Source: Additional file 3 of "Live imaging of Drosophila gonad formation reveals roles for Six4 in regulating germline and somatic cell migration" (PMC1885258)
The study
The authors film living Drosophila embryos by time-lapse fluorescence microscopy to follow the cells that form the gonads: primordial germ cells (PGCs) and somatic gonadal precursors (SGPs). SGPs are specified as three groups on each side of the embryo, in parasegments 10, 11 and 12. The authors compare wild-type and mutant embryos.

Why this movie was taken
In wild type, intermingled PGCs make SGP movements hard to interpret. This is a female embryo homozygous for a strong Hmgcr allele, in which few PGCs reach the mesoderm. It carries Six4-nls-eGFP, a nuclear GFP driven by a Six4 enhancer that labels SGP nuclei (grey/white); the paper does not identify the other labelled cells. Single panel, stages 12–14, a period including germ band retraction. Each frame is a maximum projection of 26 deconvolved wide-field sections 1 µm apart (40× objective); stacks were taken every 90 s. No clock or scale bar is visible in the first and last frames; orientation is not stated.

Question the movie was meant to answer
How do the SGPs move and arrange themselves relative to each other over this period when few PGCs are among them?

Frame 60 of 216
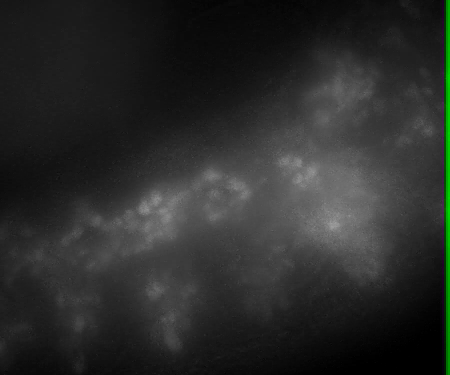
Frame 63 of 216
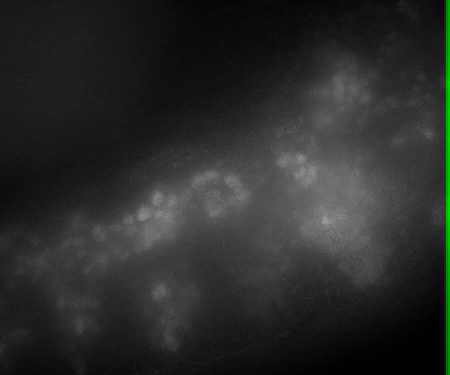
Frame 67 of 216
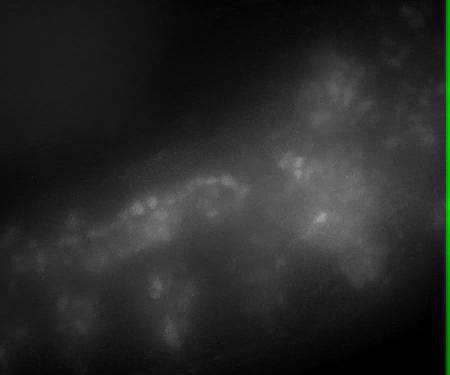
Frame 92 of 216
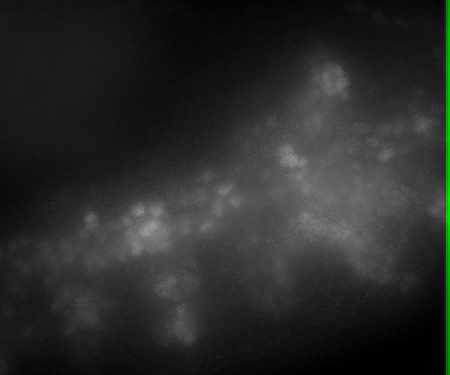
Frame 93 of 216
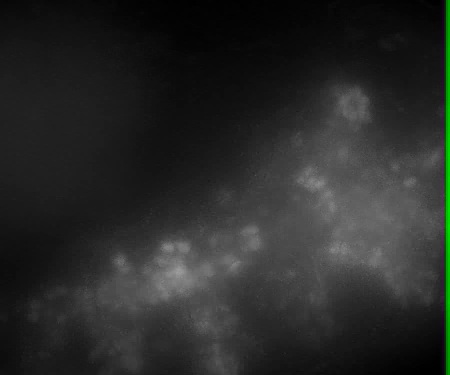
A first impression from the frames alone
Two SGP landmarks converge over about two hours, through the making and breaking of visible links, then stop. Seen: a pair of nuclei on the dorsal edge of the anterior cluster (frames 60-93) can plausibly be followed into the anterior-dorsal rim of the loop (frames 105-160). By eye on the contact sheets, its distance to the posterior-tip nuclei falls by nearly half between about frames 60 and 137. About a third of the distance at frame 93 is lost by frame 137, and it then stays nearly flat to about frame 160. The arc and file of frames 63-68 form and break up while the spacing is still large. This revises the note that the tip came little closer to the cluster in frames 93-120. Inference: convergence of the groups and visible bridging may be separate processes, and convergence may end when the groups meet around the loop. Final rounding would then be a different step. A small part of the fall coincides with the roll at frames 92-93.

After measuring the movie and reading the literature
Two gonad cell groups close in steps
In one fly embryo with few germ cells near the gonad, two neighbouring groups of gonad support cells appeared to draw together mostly in one quick step, after a chain of nuclei between them had come and gone, and then closed only slowly.

What cannot be tested comes first: this is one embryo, one landmark pair and a projection, so true 3D distance and repetition are unknown.

Somatic gonadal precursors start as three groups that merge and then round up. The first reader proposed that a bright nuclear pair on one group and the tip nuclei of the next approach for about two hours, then stop.

The overall loss is there. Spacing falls from about 91 px (frames 56-63) to 56 px (133-140), or 39%. The time course differs. Spacing does not shrink before about frame 80. About 60% of the peak-to-end loss then comes in some 25 minutes (frames 80-97), and the rest follows slowly, with another 10% after frame 137. It slows rather than stops, and the tip nucleus blurs at the end.

Three of three loop-side nuclei approach the pair in this burst. Unguided tracking supports identity for 6 of 6 nuclei over frames 84-97 with a larger template, but only 4 or 5 of 6 with a smaller one, and it swaps tip nuclei when started at 76 or 80. The secure part is thus 95 to 69 px over 84-97. Only 1% of off-gonad tissue pairs shrink as much in 80-92 or 93-97, though these pairs overlap; 97-117 is indistinguishable from background. The frame 92-93 jump adds under 3 px. Anterior nuclei keep their distance to frame 128. A local tilt of the posterior gonad remains possible.

The arc of nuclei is real and brief: the weakest point along it peaks at frames 67-70 and is about zero from 75, while spacing stays high. In this one event, alignment and shortening are separate in time. Whether the arc is a cellular link is untested, because only nuclei are labelled; so is any cause of the slowing.

Figure 2B arrows suggest that the reader's 'anterior cluster' is the paper's middle group, making this PS11 to PS12 (inference). The authors already conclude from this movie that association precedes compaction as a distinct behaviour. Later work separates fusion from compaction and finds that neither needs germ cells. The idea of a separate rounding step is therefore not new. What remains is an uneven time course and a possible posterior-first order in one embryo.

In the one Six4 mutant movie the isolated anterior cluster shows no sustained approach. Wild type could not be matched. The sensible verdict is an ordinary merger with a modest timing detail.

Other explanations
1. Tilt or bending of the gonad shortens the projection in 80-97 (about 20% as main cause). For: body movement and roll at this time; gonad-column ratio 0.90. Against: off-gonad pairs keep their length (median 1.01), pair-S is steady (assuming similar depth), the jump itself adds only 2.8 px. A local tilt of the posterior part alone is not excluded.
2. Landmark swap (about 10%). For: automatic tracks from 76 or 80 fail for tip nuclei. Against: over 84-97, where identity holds with the larger template, the loss is still 27%; R approaches as well.
3. The late slow phase is loop geometry, rim nuclei held apart perhaps by one or a few stray germ cells (about 40%, compatible with the main explanation). For: dark hole between the landmarks; similar rimmed gaps in S2, S4 and S6. Against or untested: germ cells are unlabelled.
4. Depth: the tip blurs after about 153-157, so the final flat part may hide approach along z.

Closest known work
Nearest: PMC1885258 (opened, source): same embryo, same two-step conclusion; lacks a distance-time curve and order of closure.
PMC3530444 (opened, introduction and live-imaging results): clusters merge in stages 11-13, then compact in 13-14; normal without PGCs; broad migratory extensions at early stage 13 possibly used for the merger; anterior and posterior SGPs move inward. Membrane marker, wild type and ena; no two-group distance curve in the passages read.
PMC5127561 (opened, passages): fusion and compaction scored as separate phenotypes, not needing PGCs; fixed tissue.
PMC12264712 (opened, passages): six4-nlsRFP tracking, imaging from stage 15.
PMC12752509, PMC3772052: search listing only, not opened.
Left as new: only the uneven timing in one embryo and the possible order of closure.

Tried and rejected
Duplicate frames: none. Jump at 92-93 as cause: 2.8 px only. Uniform foreshortening: off-gonad lengths and pair-S steady. Affine correction at 92-93: 6 px residual, unusable. Small-template automatic tracking and automatic tracking from 76 or 80: nuclei swapped or lost, which went against identity before 84. Following S past 128: identity lost. Wild-type landmark match: not secure, no number claimed. My first draft said two thirds of the loss was in the burst; 29 of 48 px is about 60%. It also compared the peak spacing with 0 min, which was not measured; dropped. Micrometre scale: not stated, not used.

